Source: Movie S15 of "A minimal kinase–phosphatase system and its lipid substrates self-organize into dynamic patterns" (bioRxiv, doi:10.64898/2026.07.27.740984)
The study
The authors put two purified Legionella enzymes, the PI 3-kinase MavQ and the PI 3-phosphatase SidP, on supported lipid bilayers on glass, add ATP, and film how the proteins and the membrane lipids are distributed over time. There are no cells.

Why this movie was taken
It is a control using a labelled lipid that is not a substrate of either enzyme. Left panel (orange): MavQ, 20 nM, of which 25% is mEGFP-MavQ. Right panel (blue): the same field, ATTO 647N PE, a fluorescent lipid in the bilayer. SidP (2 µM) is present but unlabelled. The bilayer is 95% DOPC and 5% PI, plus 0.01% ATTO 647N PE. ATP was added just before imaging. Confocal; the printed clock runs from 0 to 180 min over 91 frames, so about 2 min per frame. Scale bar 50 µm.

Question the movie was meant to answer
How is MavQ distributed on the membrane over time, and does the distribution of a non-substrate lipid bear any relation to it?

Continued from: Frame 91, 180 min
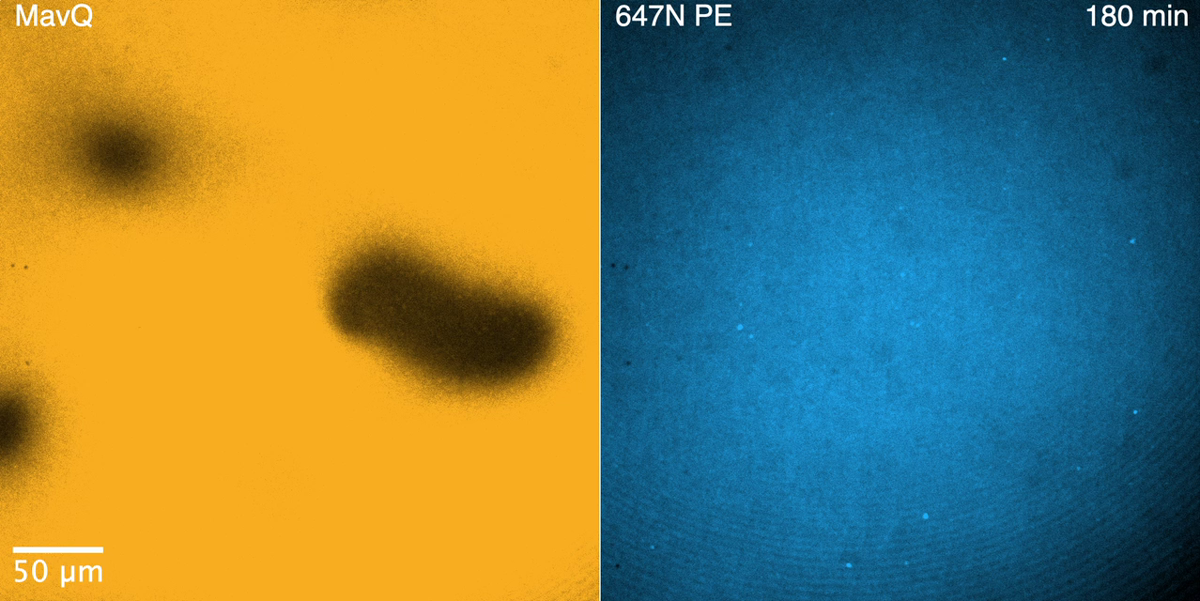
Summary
MavQ phosphorylates PI to PI3P, and SidP removes that phosphate. MavQ was reported in earlier work to bind PI3P, so its product could recruit more kinase, while delayed clearance by SidP would leave a refractory zone behind. At 0 min MavQ was nearly absent from the membrane. Its signal rose evenly at 2 min, fell to faint patches at 4 min and returned as irregular zones at 6 min. Discs hollowed into expanding rings by 8 min and merged, then broke into travelling bands by 16 min. Bands with diffuse leading and sharp trailing edges moved at about 4–5 µm/min. They fused, split and formed loops through about 62 min. From about 62 to 82 min loops filled and bands widened into domains. By 106 min the domains were nearly fixed, with sharp clearing segments running along their margins. MavQ then became the continuous phase by 154 min, and small bare islands filled. Three islands remained in view at 180 min. The balance shifted slowly toward binding, but the cause is not visible: PI3P accumulation, continued MavQ loading or weaker SidP are all possible.

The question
MavQ is organised first as rings and travelling bands (8–62 min), then broad domains (82–130 min), then a nearly continuous layer with bare islands (154–180 min). The PE does bear a relation to it: a weak, inverse one. Single frames look featureless by eye, but the PE is about 2% dimmer under the early rings and 3–4% dimmer under dense bands. In the patterned intervals from 10 to 130 min it dims by 2–4% where MavQ arrives and recovers by 3–4% where it leaves. After about 130 min membrane still loses about 2% as it fills. The dip is graded with MavQ density and follows it within the 2-min sampling. A labelled PC in a companion movie shows a similar dip, so it is not peculiar to this lipid or dye. General exclusion of membrane lipid by dense protein is the likely reading; an optical effect of the protein layer is less likely but not excluded. The membrane is not lost, and so small a displacement is more likely a consequence of the pattern than its cause. The broad gradient and the larger early dimming do not follow MavQ. PI and PI3P were not imaged.

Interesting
1. A bystander lipid is weakly pushed out of MavQ-rich membrane. I am confident of the deficit and its reversibility, less of its origin: steric exclusion and transport along protein gradients both fit. Varying MavQ density and the lipid's headgroup size, and imaging the two leaflets separately, would test it.

2. Clearing recurs at one place. Sharp segments reached the central body's end face three times, at about 96, 126 and 166 min. This suggests local reloading followed by PI3P removal. I am fairly sure of the recurrence, less of the mechanism. Imaging a PI3P probe with labelled SidP, and varying SidP dose, would test it.

3. Small bare islands fill from all sides without a visible clearing segment, while the largest still produced one at 166 min. There may be a minimum size for clearing, set by PI3P diffusion and turnover. Confidence is moderate, since few islands were seen and time is confounded with size. Bilayer corrals of different sizes would test it.

4. Travelling bands give way to filling without any change made by the experimenter. Slow MavQ loading or SidP loss could cause this; simple ATP depletion should instead favour clearance. The shift is certain, its cause open. Adding fresh SidP late, or washing out soluble MavQ, would help separate these.

